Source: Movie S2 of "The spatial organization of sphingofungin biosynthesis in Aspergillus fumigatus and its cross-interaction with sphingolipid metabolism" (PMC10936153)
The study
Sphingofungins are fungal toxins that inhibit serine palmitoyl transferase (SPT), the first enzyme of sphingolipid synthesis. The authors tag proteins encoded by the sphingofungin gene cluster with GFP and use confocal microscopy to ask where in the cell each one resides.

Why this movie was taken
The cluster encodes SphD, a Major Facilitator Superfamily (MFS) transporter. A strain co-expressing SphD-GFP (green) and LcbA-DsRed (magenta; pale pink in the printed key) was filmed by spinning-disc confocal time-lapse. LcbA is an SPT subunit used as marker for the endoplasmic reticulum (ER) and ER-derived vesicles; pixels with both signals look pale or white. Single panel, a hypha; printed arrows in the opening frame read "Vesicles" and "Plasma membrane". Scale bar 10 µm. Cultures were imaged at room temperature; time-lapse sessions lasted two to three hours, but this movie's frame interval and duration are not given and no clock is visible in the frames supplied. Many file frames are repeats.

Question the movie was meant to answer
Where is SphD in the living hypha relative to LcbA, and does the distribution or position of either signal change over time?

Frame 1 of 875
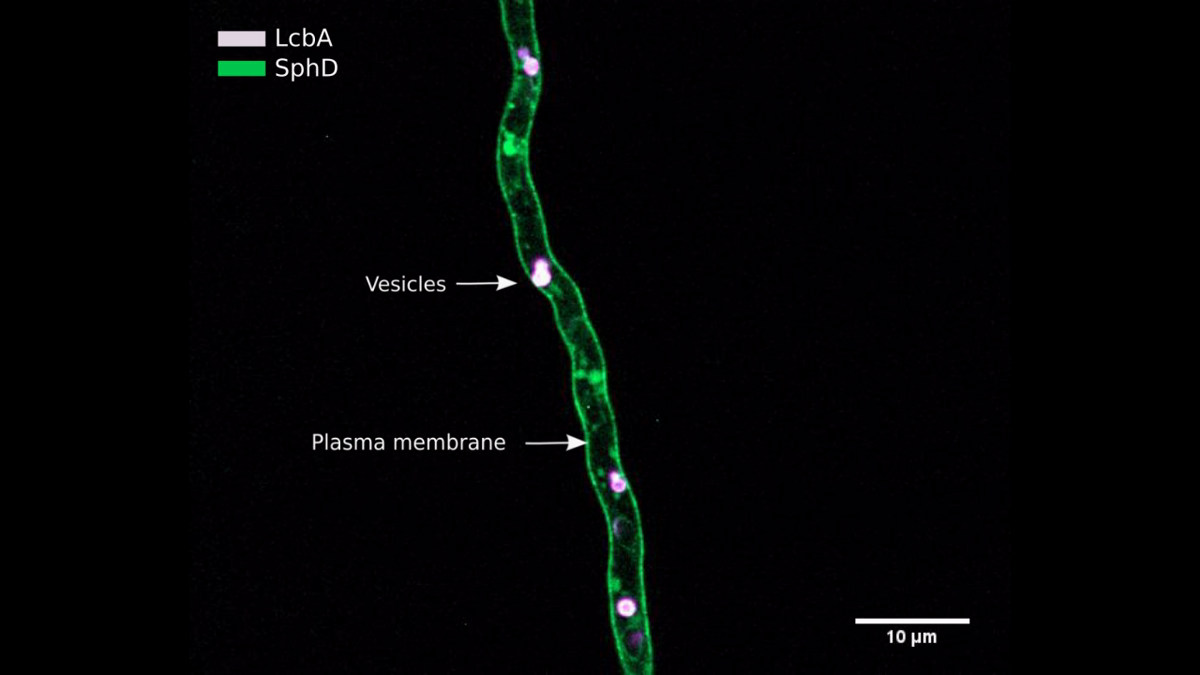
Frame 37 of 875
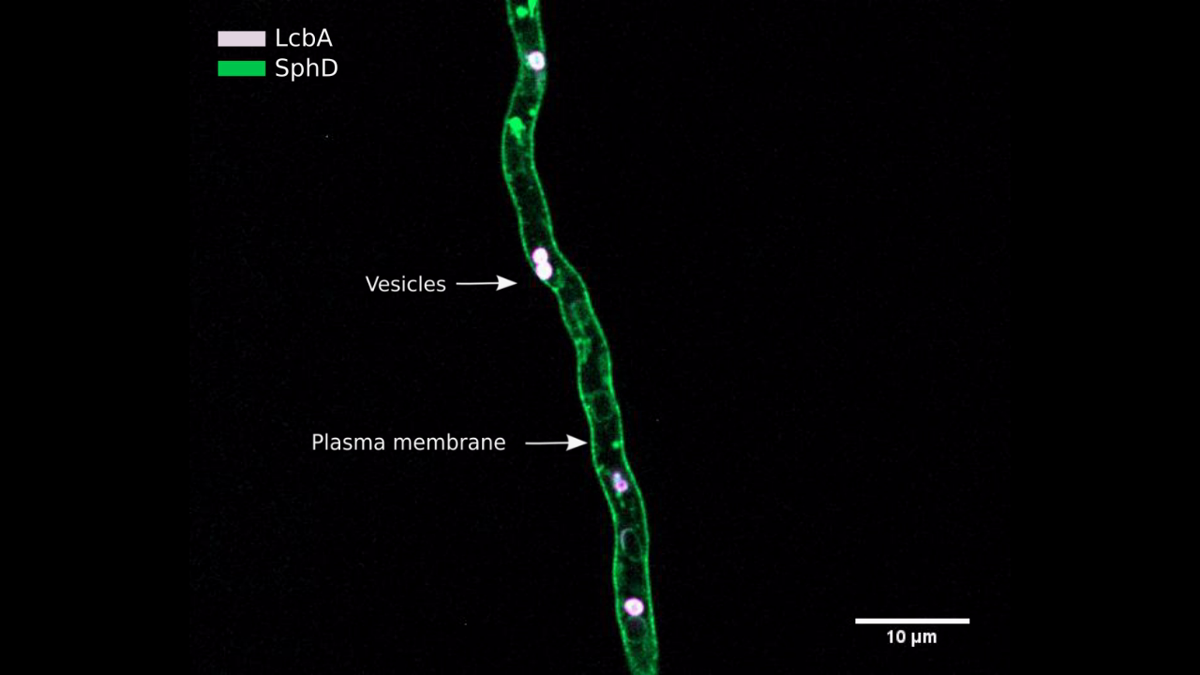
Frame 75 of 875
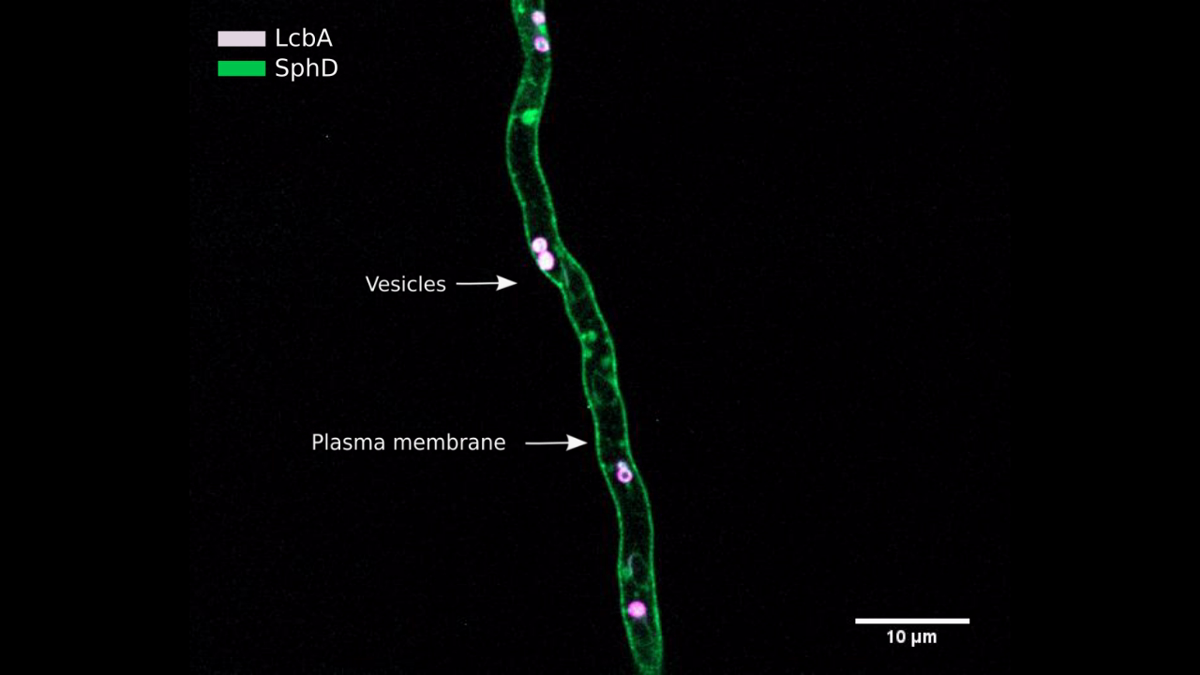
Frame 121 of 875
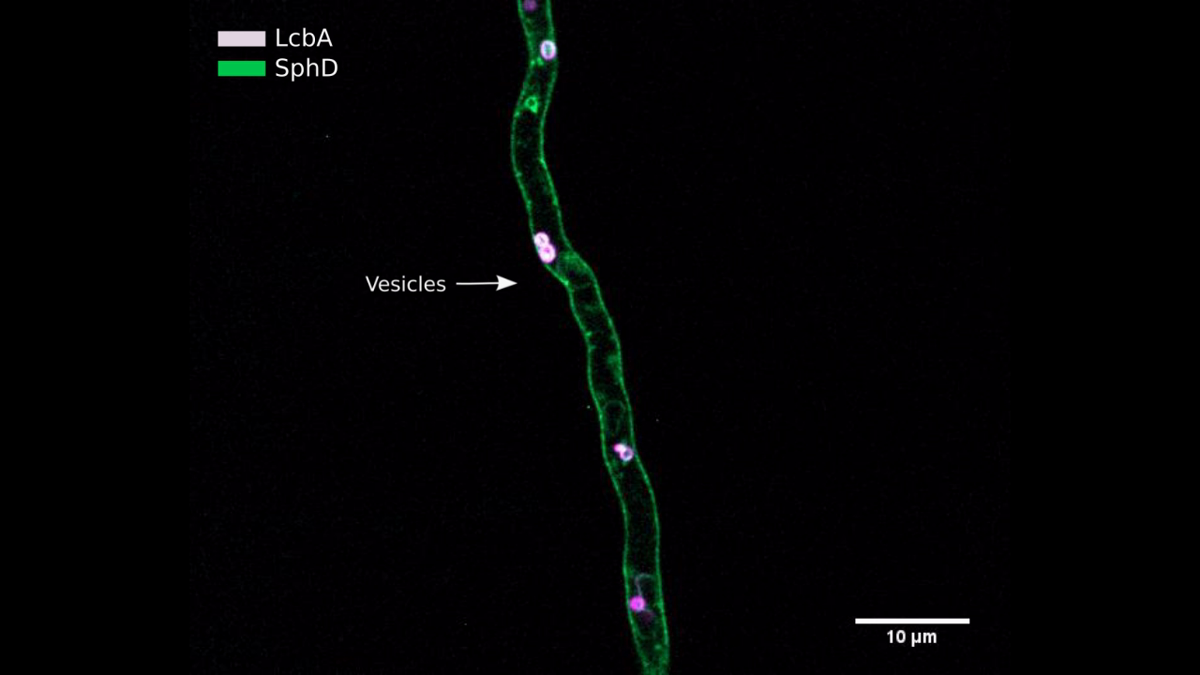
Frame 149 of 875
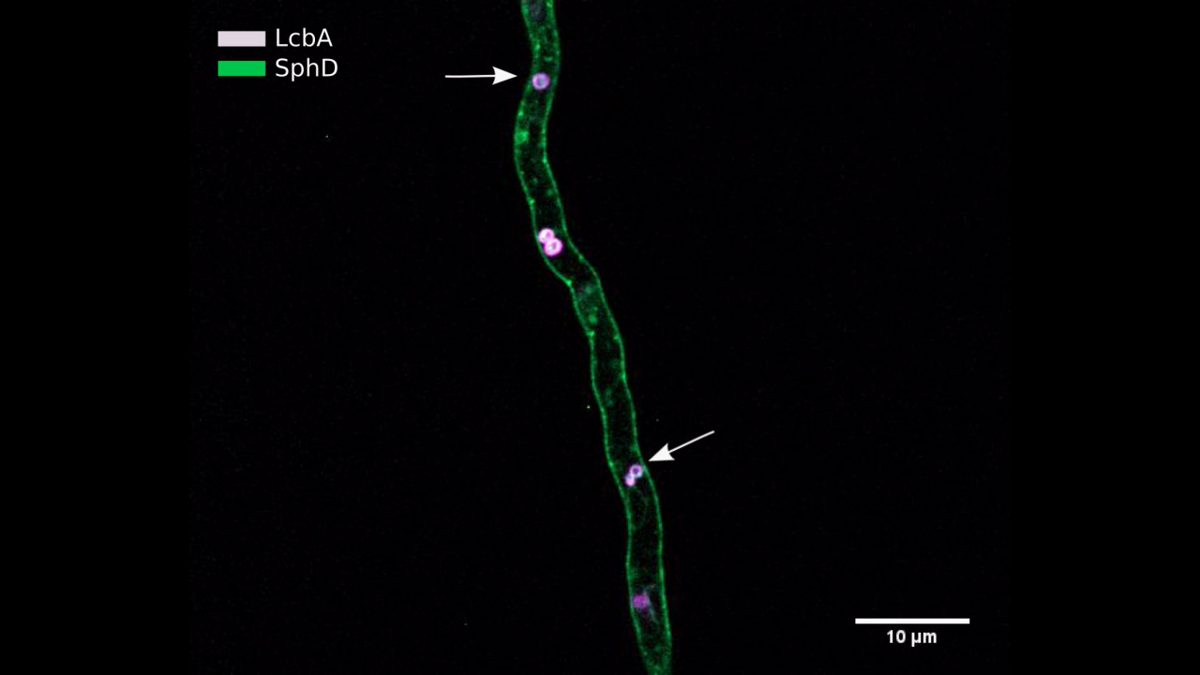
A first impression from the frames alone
The SPT marker sits in a few compact hollow shells rather than a visible ER network. Frames: LcbA is concentrated in 1-2 µm bodies that show dark centres once saturation eases, with only faint arcs elsewhere and no evident cortical or reticular ER. Established knowledge: SPT is an ER enzyme, and crowding or oligomerising fluorescent tags can stack ER into whorls; DsRed is tetrameric in its original form. Inference: the bodies may be organised ER whorls, a specialised SPT domain, or LcbA around lipid droplets or vacuoles. If native, SPT would be concentrated in a few movable organelles, which matters for how a self-made SPT inhibitor is tolerated.

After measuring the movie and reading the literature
Hollow enzyme shells may come from the tag
In this one hypha the red-tagged sphingolipid enzyme collects in hollow shells (6 of 7 bodies followed), but the paper's two images of the same enzyme with a green tag show ordinary ER-like rings instead, so the red tag may be helping to make the shells.

No experiment here tests LcbA at native level, with a monomeric tag, or by electron microscopy; the cause of the shells is therefore inferred.

What is seen holds. LcbA, a subunit of the ER enzyme that sphingofungins inhibit, is filmed in one hypha. Of seven bodies examined, six have dark cores; the small seventh looks solid. An automatic count was weaker, 40 of 131 peak-frames. Early frames are clipped, but rings persist in red and green once unclipped. Rim-to-rim diameter is 0.7-1.1 µm. In six of six frames, bodies covering 6-8% of the hypha hold 52-64% of displayed red signal. Against the reader's wording, faint perinuclear-type arcs are present, 38 in 12 frames, about a quarter as bright. No red network or cortical ER is visible.

Shells recur in two of four other movies; S1 also has many perinuclear rings, and S4 and S5 cannot test the point. None carries LcbA-GFP.

The stills supply the tag comparison. LcbA-DsRed forms compact bodies in 12 of 13 panels, including one with no sphingofungin enzyme. LcbA-GFP shows no such dominance in two of two images: a clear ER-like pattern in Fig S3 and rows of rings in low-resolution Fig S17. Both fusions use the olicP promoter and are overexpressed. The best explanation, about 65%, is ER-derived shells promoted by overexpressed LcbA with DsRed.

Several results pull the other way. Integration is ectopic, so levels may differ. SphH-DsRed does not form an obvious set of shells, so the tag alone is not enough. LcbA-DsRed also labels perinuclear ER. The tag swap for SphH left its correlation near 0.2, and my red-fraction comparison of S1 with this movie found no difference. Only two LcbA-GFP images exist, and S17's channel labels look doubtful. Native vesicles remain possible, about 17%.

The paper already shows and names these bodies as ER-derived vesicles; S3 is cited only for bleed-through. The nearest mechanism is overproduced ER enzymes remodelling Fusarium ER; tag self-association driving stacked ER is known in human cells. What is left is a caution limited to this paper's LcbA-DsRed strains: sharing a shell with LcbA-DsRed may not show native co-compartmentalisation. Whether DsRed actually draws SphD into shells is untested. A monomeric tag at native level, with an independent ER marker, would decide.

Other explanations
1. Native SPT-rich ER-derived vesicles (the paper's view): about 17%. For: common in LcbA-DsRed panels (12 of 13); several Sph-GFP proteins sit on the shells. Against: not evident in 2 of 2 LcbA-GFP images; every shared-shell panel carries LcbA-DsRed.
2. Overexpression level alone, independent of tag: about 10%. For: overproduction suffices for toxisome-shaped structures in Fusarium; ectopic integration leaves level uncontrolled. Against: LcbA-GFP on the same promoter looks like ordinary ER.
3. LcbA around lipid droplets, on vacuoles, or degradation bodies: about 7%. For: round, hollow; no droplet or vacuole dye used. Against: SphD-GFP remains on the rim, and shells adjoin LcbA-outlined nuclei in Fig 2A. Pex3 argues against peroxisomes, though that panel shows caps rather than clear shells.
4. Display or deconvolution artefact: about 1%. For: early clipping. Against: unclipped rings in two channels, 2 other movies and the stills.

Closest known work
Nearest for the structures: PMC10936153 (source, opened), which shows and names them as ER-derived vesicles.
Nearest for the cause: PMC10786393 (opened, passages): overproduced Tri1, Tri4, Hmr1 or calnexin suffices for toxisome-shaped ER in Fusarium. Same: overproduced ER enzyme and spherical ER bodies in a toxin-making fungus. Differs: other fungus and proteins; no GFP/DsRed contrast in passages read.
PMC3618057 (opened, passages): YFP-Langerin OSER is almost completely suppressed by monomeric YFP. Same: tag self-association. Differs: human cells, other tag and protein.
PMC5347122 (opened, passages): Fusarium toxisomes with karmellae and whorls by electron microscopy, induced by toxin conditions.
PMC10735356, PMC8430881: abstracts only; oligomerising or HMGR-domain proteins cause ER aggregates/OSER in plants.
Left as new: only the reading that the LcbA 'ER-derived vesicles' in this paper differ by tag, an inference from 2 LcbA-GFP images. My searches found no other paper on LcbA/SPT shells in Aspergillus.

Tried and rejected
- 'No ER label': rejected, 38 faint arc-frames in 12 frames.
- Saturation as the cause of rings: it hides centres early but does not make them.
- Bleed-through: weakened by variable green/red ratios and the DsRed-only control.
- SphD dependence: rejected, shells occur without it (S3, Fig 2B).
- Red-fraction comparison of S1 and S2: no difference (top 5% of red pixels 48-53% versus 50-57%), although S1 has more rings by eye; it neither supports nor tests tag dependence.
- 'All bodies hollow': narrowed to 6 of 7; F appears solid.
- Tag swap in Fig 3A leaving SphH PCC near 0.2: on its face against tag dependence; not decisive, as PCC does not measure shape.
- Proof that DsRed pulls GFP proteins into shells: not obtained. Fig 8B (PvHLH-GFP on shells with LcbA-DsRed) versus Fig 6B (HLH-GFP in large rings without it) fits, but peptide species and promoter may differ.

